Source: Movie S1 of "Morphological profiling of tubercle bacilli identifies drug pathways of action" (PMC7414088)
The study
The authors image bacteria treated with antibacterial drugs and ask whether changes in cell shape and internal organisation can be used to classify how the drugs act. The main work is on fixed, stained Mycobacterium tuberculosis; live films were made in the related species M. smegmatis.

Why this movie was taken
It is one of three live films, each with a different drug. M. smegmatis (mc2 155 background) carrying RpoB-EGFP, a fluorescent fusion to an RNA polymerase subunit, grows in rich medium at 37 °C in a constant-flow microfluidic device under a widefield microscope. There are 10 h without drug, 6 h with ethambutol (9.375 µg/ml), a cell wall-acting drug, then 10 h of drug-free recovery. Single panel, 105 frames, 26 h in total; even spacing would give about 15 min per frame, with drug from roughly frame 41 to 65. No clock or scale bar is visible. The colour key is not given; green to cyan is probably EGFP, and the blue background probably the transmitted-light image.

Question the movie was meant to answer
Do the growth, shape and RpoB-EGFP signal of the bacteria change before, during and after ethambutol, and if so how and when?

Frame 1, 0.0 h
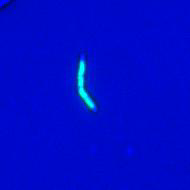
A mycobacterium is a rod that builds new wall at its poles, usually faster at the older one, rather than along its sides. Its envelope layers peptidoglycan, arabinogalactan and long mycolic acids. Ethambutol is known to inhibit the Emb arabinosyltransferases that build the arabinan, leaving fewer attachment sites for mycolates and hitting hardest where wall is being made, at the growing tips. RpoB-EGFP marks RNA polymerase, most of which normally sits on DNA, so the reporter roughly outlines the transcribing nucleoid. The experiment asks whether blocking wall assembly stops elongation, alters shape and rearranges the polymerase, and whether those changes reverse on washout.

At the start, without drug, a single slender rod, or possibly two sister cells still joined, carries strong RpoB-EGFP along most of its length. Both tips lack the signal, one over a longer stretch, as expected if the nucleoid is excluded from the poles; the longer cap may be the faster-growing pole, but one frame cannot show growth. The cell bends sharply partway along with no clear gap in polymerase signal there, so the bend could be a developing division site or simply a curved cell. Near-uniform, probably saturated brightness hides any finer polymerase clustering.

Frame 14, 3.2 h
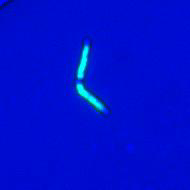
The rod is elongating and has split its polymerase-bearing, presumably nucleoid, territory in two, giving a pre-drug baseline of growth and division. RpoB-EGFP parts just beside the bend by 0.5 h; the gap widens until about 1.5 h and then holds while both halves lengthen. It probably marks a septum between separated chromosomes, though without a membrane label I cannot tell when the cytoplasm became partitioned. The sisters stay end to end, with no abrupt snapping apart.

Both outer tips move outward, consistent with polar growth, and total length rises roughly 1.4-fold. RpoB-EGFP stretches lengthen with the cells and stay bright, so the nucleoids probably expand as the sisters grow, leaving polymerase-poor caps at the tips.

The bend now lies inside one sister, so it is not itself the division site. That sister lengthens more and its initially shorter cap extends, weakening my suggestion that the longer cap marked the faster pole.

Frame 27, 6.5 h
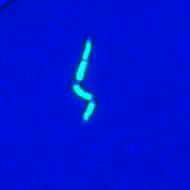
Both sisters enter another round of division before any drug, and one pair of daughters separates by an abrupt mechanical break. In the bent sister, RpoB-EGFP parts near the middle by 3.7 h; the straighter sister follows at about 5.0 to 5.5 h, leaving four polymerase-bearing territories. This asynchrony fits the asymmetric growth and division of mycobacterial sisters.

Between 6.0 and 6.2 h, within a single frame interval, the outer daughter of the bent sister swings sharply around its gap while staying attached. This resembles V-snapping: in other M. smegmatis work the wall breaks within about 10 ms of septation finishing and leaves the daughters joined at a hinge (PMC4999543). The delay of roughly 2.5 h implies that polymerase parts well before the wall separates, and supports reading such gaps as division sites. The older central junction, parted since 0.5 h, shows no comparable snap.

The chain lengthens by only about a tenth, about half the earlier pace, although the polymerase-bearing area still grows by about a fifth. Elongation has therefore probably slowed somewhat without ethambutol in these hours, which matters for the baseline.

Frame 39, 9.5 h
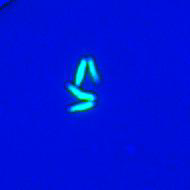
The second pair of daughters now breaks apart as well, completing this round of division without drug. The outer daughter of the straighter sister swings through roughly a right angle between 7.0 and 7.2 h, a little under 2 h after its polymerase territories parted, again placing wall fracture well after polymerase separation. It then folds back more slowly into a narrow V while its new pole stays beside its sister's. The earlier pair also closes, to nearly side by side. A remaining wall hinge, adhesion between waxy envelopes and medium flow could all contribute to this slow folding.

All four cells lengthen, and both their summed outlines and the polymerase-bearing area grow by about a quarter in 3 h. In absolute terms that is close to the pace of the opening hours, so the earlier slowing has not continued. At the central junction, the bent cell's tip now projects well past its neighbour's end, and that end lies against the bent cell's side. The two new poles have therefore probably come apart, so that pole growth or sliding can carry them past each other.

RpoB-EGFP remains bright and unbroken within each cell, with no clear new division gap. These four growing cells are the immediate baseline for ethambutol, due at about 10 h.

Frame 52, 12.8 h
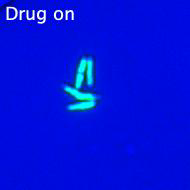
Ethambutol arrives between 10.0 and 10.2 h, when the drug label appears, but the cells do not stop at once: they still elongate a little, and one enters division. The inner daughter of the straighter pair shows a RpoB-EGFP dent near its middle from about 11.2 h and a clear gap by 11.5 to 11.8 h, while its sister's signal stays continuous. This chromosome was probably already replicating or segregating before exposure, and ethambutol does not directly block either process. The gap remains narrow an hour later, with no snap, but earlier wall breaks came about 2 h after polymerase parting, so it is too soon to call division arrested.

The polymerase-bearing area grows at about half its pre-drug pace and flattens after about 12.2 h. Before the drug that pace had been roughly steady, so this slowing fits failing arabinan supply at the poles, though without an untreated control the chamber cannot be excluded. The bent cell gains a dim, polymerase-poor extension at its hinge pole, the one beside its parallel sister and far from the central junction; this is probably residual polar growth, although a tip tilting through focus would look similar.

The straighter pair folds almost parallel, a movement begun before treatment. RpoB-EGFP stays bright, with no convincing bulging or lysis.

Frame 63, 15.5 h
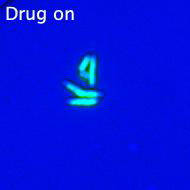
The dividing cell completes wall separation despite ethambutol, and one of its daughters then loses polymerase signal. Between 12.8 and 13.0 h it kinks abruptly at its RpoB-EGFP gap, and the half next to the central junction swings across toward the long neighbouring cell. That swing carries the junction-side pole away from the bent cell, so the contact inherited from the first division is now gone; instead the long cell's free pole comes to lie against the bent cell. The V-snap follows the gap by about 1.5 h, near the short end of the drug-free delays, so division was not arrested. Work in Corynebacterium and M. phlei likewise found that ethambutol blocks wall synthesis at the poles but not division (PMC5296602).

The swung daughter dims between 13.5 and 14.0 h and, apart from flickers, stays dim, while its sister remains bright. It also looks shorter. Partial lysis through a defective new pole is a likely explanation; tilting out of focus could also dim and foreshorten it, and reduced polymerase content is possible.

The other cells keep strong RpoB-EGFP and gain little length, so elongation has nearly stalled. From about 15.0 h the bent cell's polymerase begins to draw back from its central-junction pole within an almost unchanged outline. Its sister settles parallel beside it, without visible bulging.

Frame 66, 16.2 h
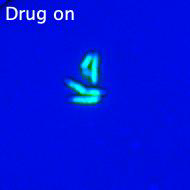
The bent cell may be starting another division while ethambutol is still present. Its RpoB-EGFP narrows into a notch just on the hinge side of the bend, toward the pole it shares with its parallel sister, hinted at by 16.0 h and clearer at 16.2 h, setting off a shorter, rounded stretch of polymerase. The likeliest reading is separating nucleoids around a forming septum, which would mean that the drug can nearly halt elongation while chromosome segregation and septation continue. A slight kink, or compaction of the nucleoid on one side, could look the same; a lasting gap or a later snap would support division. Meanwhile the polymerase keeps drawing back from the central-junction pole.

The dim daughter holds its residual signal and outline with little further fading. That argues against complete lysis, but it does not separate a limited leak from a cell tilted out of focus. The remaining cells stay bright with no clear lengthening, and no bulge develops. The drug label persists to 16.2 h, so recovery has not visibly begun.

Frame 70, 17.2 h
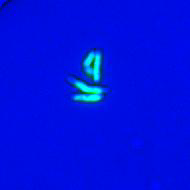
Ethambutol leaves between 16.2 and 16.5 h, when the drug label disappears, but the cells do not resume growth within the first hour. Their outlines gain no clear length, as expected if bound drug must first clear and arabinan synthesis must restart before the poles can extend.

The bent cell's RpoB-EGFP notch fills in, becoming continuous again by about 17.0 h with no snap, so my reading of it as a new division is weakened. Meanwhile its polymerase draws back further from the central-junction pole, mostly by 16.8 h, a withdrawal that began under the drug, leaving a longer dim cap inside an almost unchanged outline on that side. The nucleoid has therefore probably compacted or shifted inward; that tip tilting out of focus could look similar, and new polar growth would have lengthened the cell.

The dim daughter neither brightens nor disappears. Its sister begins to weaken slightly, while the long cell and the bent cell keep strong RpoB-EGFP. Washout alone has not restored the lost signal so far.

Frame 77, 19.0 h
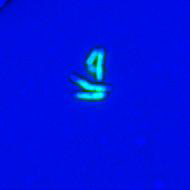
The cells stay stalled nearly 3 h after ethambutol washout, and a second cell now loses polymerase signal. No outline gains clear length, no new RpoB-EGFP gap lasts and nothing snaps. The small shift of the whole cluster is not growth. Recovery probably requires more than removing the drug: in other work mycobacterial poles extend only when new peptidoglycan, arabinogalactan and mycolates are assembled together, so arabinan supply and the tip machinery may both need rebuilding. Lasting damage is also possible.

The bent cell's polymerase reaches slightly back into the dim cap at its central-junction pole around 17.5 to 18.0 h, then recedes by 18.5 h, within an unchanged outline. This reversal weakens my idea of steady nucleoid compaction; small changes in tilt or focus fit at least as well.

The sister of the dim daughter, bright until about the time of washout, fades clearly by 19.0 h, while the long cell folded beside it does not. Without growth, dilution is unlikely, and general bleaching should have dimmed the long cell too; reduced polymerase, a slow leak or a local change of focus could explain it. Both products of the division under ethambutol are now dimmer than their neighbours. The first to dim keeps its outline and residual signal, so it has neither recovered nor fully lysed.

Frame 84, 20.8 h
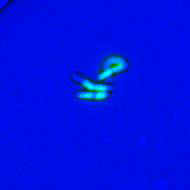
The cells that are still bright begin to rearrange their polymerase before they measurably lengthen. In the bent cell's parallel sister, the RpoB-EGFP thins near the middle from about 19.5 h, is visibly parted by 20.0 h and forms two clear blocks by 20.8 h. A narrower break appears in the long cell at about 20.2 h and persists, and the bent cell shows a faint notch near its bend. Parting preceded wall separation earlier, so nucleoid segregation and division may be resuming before polar growth. Nucleoid condensation could also split the signal, and the bent cell's previous notch closed again, so a lasting gap or a snap is needed.

The straighter cell's descendants swing together by 19.5 h, return by 20.2 h and swing out again by 20.5 h. They pivot where the long cell's free pole touches the bent cell, a contact made after the snap under ethambutol and not the original division junction. This reversal suggests flow moving a loose attachment, not growth or V-snapping. The folded part, made of the two daughters born under the drug, looks dimmer and blurred, which could be continuing polymerase loss or simply a lift out of focus.

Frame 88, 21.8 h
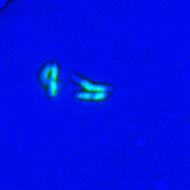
The straighter cell's descendants come free of the bent cell's pair. They still touch at 21.0 h and are clear by 21.2 h, then turn as a group and end beside the bent cell's dim central-junction pole. The link that fails is the contact between the long cell's free pole and the bent cell's side, which formed only after the division under ethambutol. M. smegmatis has no flagella, so flow probably carried the group once this loose surface adhesion gave way. It is not a V-snap, because no septum ever joined these two surfaces, and whether ethambutol affected the adhesion is unknown.

The RpoB-EGFP gap in the bent cell's parallel sister persists for the hour, and the break in the drifting long cell is still discernible. This favours continuing segregation over a passing notch, but neither cell snaps or measurably lengthens. The bent cell's faint notch, by contrast, becomes hard to distinguish.

The drifting group's folded, dim part sharpens as it turns, so its earlier blur was largely tilt or focus, weakening my suggestion of continuing polymerase loss. It remains dimmer than its neighbours.

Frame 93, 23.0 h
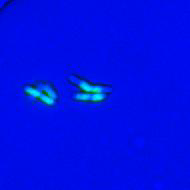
The cells hold their divided polymerase arrangement nearly 7 h after washout, but wall separation and clear elongation have still not resumed. In the bent cell's parallel sister, RpoB-EGFP stays in two territories, parted now for about 3 h, with no snap. That favours lasting nucleoid segregation, though whether a septum lies between them is unknown. The earlier breaks followed parting by about 1.5 to 2.5 h, so this one is already running late. The block nearer the drifting group is dimmer, perhaps from unequal polymerase content or focus.

The bent cell's polymerase draws back slightly from its other pole, the hinge pole beside the parallel sister, leaving a longer dim cap there by 22.8 to 23.0 h. Its outline barely changes in this hour, so a shift of the nucleoid or a little tilt fits better than polar growth.

The freed group swings back and forth as one unit, most likely pushed by flow. Its folded, dim part stays joined to the long cell, whose polymerase break persists, so the hinge left by their drug-free division outlasts the looser contact that failed. The dim part does not brighten.

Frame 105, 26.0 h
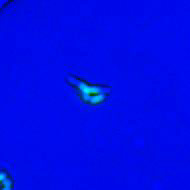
The bent cell's parallel sister finally completes division, the first clear wall separation after ethambutol washout. Between 24.8 and 25.0 h it kinks abruptly at its RpoB-EGFP gap, one half swinging against the bent cell, and the V then holds to 26.0 h. This V-snap confirms that the gap marked a division site. It comes 4 to 5 h after the polymerase parted, against about 1.5 to 2.5 h earlier, so septum completion or wall hydrolysis may have been slowed by poor arabinan supply, though one event cannot prove it.

Elongation has still not clearly returned: the bent cell's outline changes little over these hours, nearly 10 h after washout. Its polymerase keeps receding and now fills less than half of the cell, leaving long dim caps at both poles. Here ethambutol's aftermath is a near-halt in growth with division still possible, but there is no untreated control. No bulging appears.

The freed group drifts mostly out of view by 24.0 h, probably with the flow, but comes back fully into view at 24.8 h. Its long cell then shows a plain, deeper polymerase gap with no snap about 4.5 h after the break appeared, and the folded pair is still dim. After 25.0 h only part of it remains visible, so its later fate is unknown.

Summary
Mycobacteria elongate at their poles and divide by septation followed by abrupt wall fracture, while RpoB-EGFP roughly outlines the transcribing nucleoid. Before drug, one rod or joined pair parts its polymerase by 0.5 h and lengthens about 1.4-fold by 3.2 h. Its descendants become four cells through V-snaps at 6.0–6.2 and 7.0–7.2 h, and the polymerase-bearing area rises about 2.3-fold by 10 h at a roughly steady absolute pace. Ethambutol, known to block arabinan synthesis, arrives at 10.0–10.2 h. That pace halves at once and reaches zero after about 12.5 h, yet one cell parts its polymerase by 11.5–11.8 h and snaps at 12.8–13.0 h; one daughter dims by 14.0 h, and its sister fades after washout at 16.2–16.5 h. The cells stay stalled in recovery. Polymerase withdraws from the bent cell's central-junction pole from about 15 h and later from its other pole, while its sister's signal parts by 20.0–20.8 h and the wall snaps at 24.8–25.0 h. A group held only by a cell-to-cell contact made after the snap under ethambutol comes free at about 21.2 h; when it returns to view at 24.8 h its long cell has a deep polymerase gap but no snap. Elongation never clearly resumes. Septation therefore probably tolerates poor arabinan supply better than polar growth does, as found in Corynebacterium and M. phlei (PMC5296602), although those cells are reported to return to normal growth after removal.

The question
Partly answered. Growth goes from roughly steady elongation before drug (with a slower spell at 3.2–6.0 h), to about half that pace at 10–12.5 h, to almost none from then through recovery; only small gains remain, chiefly an apparent extension of the bent cell's hinge pole, where tilt could contribute. The timing implicates ethambutol, but there is no untreated control, and this lineage was already slow: over the same drug-free 10 h, polymerase-bearing area rose about 2.8-fold in the study's rifampicin film and 8-fold in its moxifloxacin film. Shape changes mainly through division and folding; no convincing bulging appears. RpoB-EGFP fills most of each cell at 9.5 h, dims in one daughter by 14.0 h and in its sister by 19.0 h, splits into blocks by 20.8 h, and by 26.0 h is weaker overall and confined to the bent cell's middle. General late dimming also occurs in the rifampicin film, so it need not be an ethambutol effect. Few cells, saturation and focus changes limit quantification.

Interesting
1. The bent cell's polymerase withdraws from its central-junction pole within a nearly fixed outline, beginning under the drug; at its hinge pole the dim cap arises partly because the outline extends past the polymerase. Sharp outlines at 26.0 h favour real caps over defocus. Nucleoid compaction, reduced transcription or a slow stress response could explain the withdrawal, and since similar caps form in the rifampicin film, it may not be specific to ethambutol. Confidence is moderate. A DNA stain with RpoB-EGFP, z-stacks and nascent RNA labelling would test it.

2. Both daughters born under ethambutol dim, one within an hour of the V-snap and its sister only after washout, while the long cell hinged to them stays bright. Their new poles may be defective and leak cytoplasm. Confidence is low, because tilt or lower polymerase content could contribute. Propidium iodide, a free cytoplasmic fluorophore and many divisions scored by daughter would test it.

3. Polymerase parting preceded the snap by about 1.5 to 2.5 h before and during drug, but by 4 to 5 h in recovery, and the long cell had not snapped about 4.5 h after its own break appeared. Septation may be separable from polar growth, with slower wall completion. Confidence is moderate for separability and low to moderate for the delay. A septum marker such as Wag31 or FtsZ, fluorescent D-amino acids and mock-treated cells would test both.

